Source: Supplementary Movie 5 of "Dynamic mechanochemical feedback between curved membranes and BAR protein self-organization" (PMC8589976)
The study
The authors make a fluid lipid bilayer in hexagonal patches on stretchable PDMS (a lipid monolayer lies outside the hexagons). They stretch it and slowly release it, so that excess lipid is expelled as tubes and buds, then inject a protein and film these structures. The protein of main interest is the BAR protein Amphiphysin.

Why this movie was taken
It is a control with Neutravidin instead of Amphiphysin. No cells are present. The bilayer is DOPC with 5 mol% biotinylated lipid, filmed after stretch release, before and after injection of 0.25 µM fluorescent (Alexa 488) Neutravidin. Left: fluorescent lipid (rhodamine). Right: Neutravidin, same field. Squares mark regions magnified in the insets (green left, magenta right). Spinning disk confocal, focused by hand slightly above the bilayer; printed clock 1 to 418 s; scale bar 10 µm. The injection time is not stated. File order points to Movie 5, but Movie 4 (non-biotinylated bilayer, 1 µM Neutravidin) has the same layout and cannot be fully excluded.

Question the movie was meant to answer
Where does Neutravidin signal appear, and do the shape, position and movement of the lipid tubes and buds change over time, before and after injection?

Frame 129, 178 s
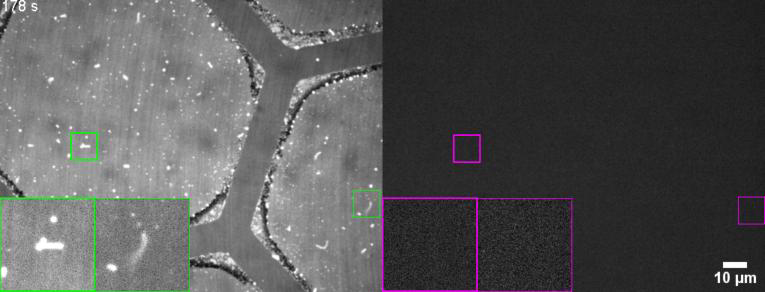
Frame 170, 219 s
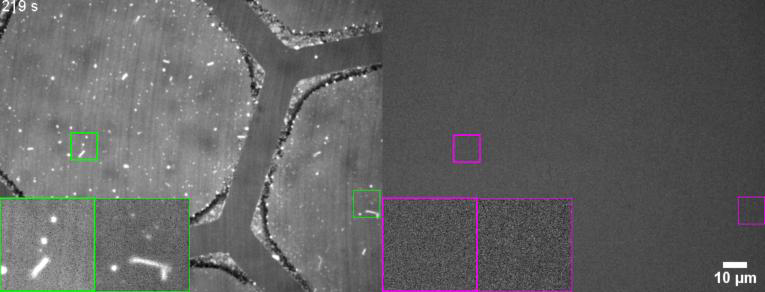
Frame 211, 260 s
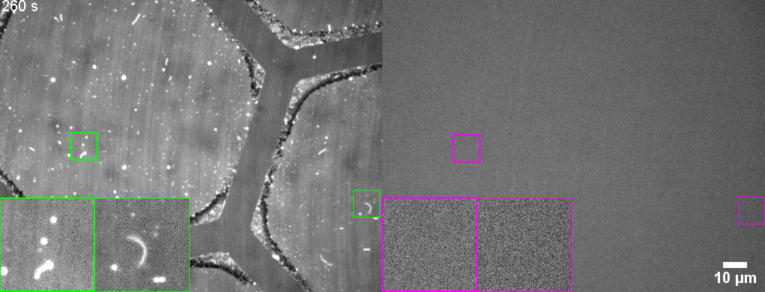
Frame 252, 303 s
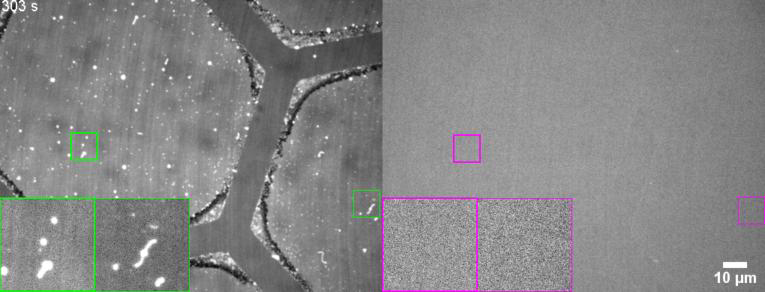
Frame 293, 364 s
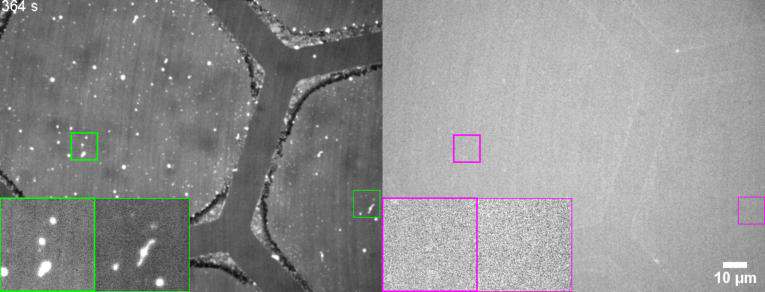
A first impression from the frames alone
Rods collapse one by one into round bodies within seconds, as all-or-none events. Frames: individual rods swing normally, then become round within about 4 s and do not swing again. The events are staggered from about 236 to 278 s, and one rod visibly bends first. Inference: staggered, abrupt changes under a smoothly rising haze suggest a threshold or nucleated step, such as a first self-contact that zips the tube closed, rather than gradual stiffening. Tubes can relax to buds without protein, and a tube standing on end also looks round, though earlier that posture lasted only seconds.

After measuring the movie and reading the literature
Short membrane tubes round up within seconds
In a bilayer that binds a sticky protein, five of 15 tracked short tubes turned within about two to three seconds into rounder, wider bodies; tubes in two films without binding also became round, but none of 16 tested was seen to widen, and the cause is untested.

What is missing comes first. The cause cannot be tested here: there is no biotin bilayer filmed without Neutravidin, pixels are clipped, there are no z-stacks, and binding was not measured on single tubes.

What is seen. Squeezed bilayers push out swinging tubes and round buds. In the biotin-Neutravidin movie, 9 of 15 tracked structures lost their rod shape for good between 226 and 297 s, one did so later and five stayed long. In 5 of the 15 (C, D, E, G, P) the change is clear: within 2-3 frames at one second each the tube becomes shorter and 1.19-1.34 times wider. Summed lipid changes little, though clipped. Three of the five are wider than the same tube seen end-on earlier; E and P had too few end-on views for a firm test. Four small ones may simply be upright.

Two parts of the first description fail. The change is not all-or-none across the set: A and H shorten only partly, and F, R and B change slowly. And 4 of 5 tubes tested had slowed 2.6 to 4.8 times before collapse rather than swinging normally. The whole population slows as the haze rises.

Controls cut both ways. Tubes also become round without binding: in Movie 4, 8 of 15 had their last rod-shaped frames by 215 s, before Neutravidin signal appeared, and one changed between two frames. I first took this as proof that binding is not needed. A width test spoke against me: 0 of 10 tubes in Movie 4 and 0 of 6 in Movie 3 ended significantly wider than their own end-on pose, and the one-frame case lost about half its signal. So the control events are not shown to be the same event. Nor are they shown to differ: display scaling changes, clipping is heavier, most frames are 5 s apart, lipid and dose differ, and the paper itself says control tubes widen.

The nearest paper is the source. It reports rounding in all controls and pinning of some longer-lived tubes by crosslinking, but in the passages read gives no single-tube timing. Kosmalska 2015 explains tubes and buds by stored area and volume. What is left is small: quick widening of 5 of 15 tubes in one movie, after slowing. I hold at about 50% that binding helps, 30% that it is ordinary relaxation alone, and 12% that tubes zip shut on themselves. A DOPC-biotin patch without Neutravidin, filmed unclipped at video rate with z-stacks, would decide.

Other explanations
1) Ordinary tube-to-bud relaxation with no role for binding (about 30%). For: the paper reports it in every control; Movie 4 tube b changes in one frame without binding. Against: b ends no wider than the rod (1.52 to 1.46 µm), its footprint falls from 3.12 to 1.76 µm2 and its signal halves, so it is not shown to be the same event; widening 0 of 16 in controls versus 5 of 15. The paper says control tubes widen, which my measure did not find, so clipping or display scaling may hide it.
2) Self-contact zips the tube shut, a threshold step (first reader; about 12%). For: abrupt, staggered, tetravalent linker. Against: no folding visible in C or E; the 5 tubes that stay long include the longest ones; tubes slow gradually first. Self-contact cannot be tested at this resolution.
3) Upright pinned tubes, or focus, clipping or splice artefact (about 8%). For: N, O, S, U are close to their end-on size. Against: C, D, G exceed their end-on width (p 0.0003 or less at threshold 0.3); neighbours in the same frame stay rods.

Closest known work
PMC8589976 (source, opened): same rounding and pinning, with crosslinking as the cause of pinning. Left as new: in 5 of 15 tubes rounding takes about 2-3 s, usually after slowing, with widening not detected in 16 control tubes.
PMC4490354 (opened, passages): Kosmalska et al. 2015; tubes store area, caps store volume, buds store both. Same physics; no linker, no single-tube collapse timing in the passages read.
PMC13217610 (opened, passages): supported membranes folding into tubes; no tube-to-bud collapse in the passages read.
PMC11214096 (abstract only): nanotubes becoming sheets at condensates; different cause and product.
Staykova et al. PRL 2013, cited in the Peer Review File; not opened.

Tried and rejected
My first draft said Movie 4 shows the same collapse and so binding is not needed. The width test went against that: Movie 4 tube b does not widen and loses about half its signal, a and p change around defocused frames 19-24, and b failed the uniform step rule of; a later rod fraction of 0.14-0.19 was also scored for b in frames 58-80 and 200-259. I withdrew the claim and the 75%. I also withdrew 'threefold to fivefold' slowing; it is about 2.6 to 4.8 times.
An automatic spot finder returned nothing (NaN background). Sites picked in frames 141-186 hide earlier collapses; re-picking on frames 10-100 found small structures that lost their wobble before or as the haze rose, e.g. (135,110), (327,137), (370,184), none a clean rod collapse. The uniform rule also flags slight steps in B, N, O, S and U, with O as early as frame 148, so event times depend on the rule. Threshold 0.6 gave the same result for C, D, E, G in Movie 5 (P had no end-on frames to compare); output for the controls was cut off after three Movie 4 tubes.

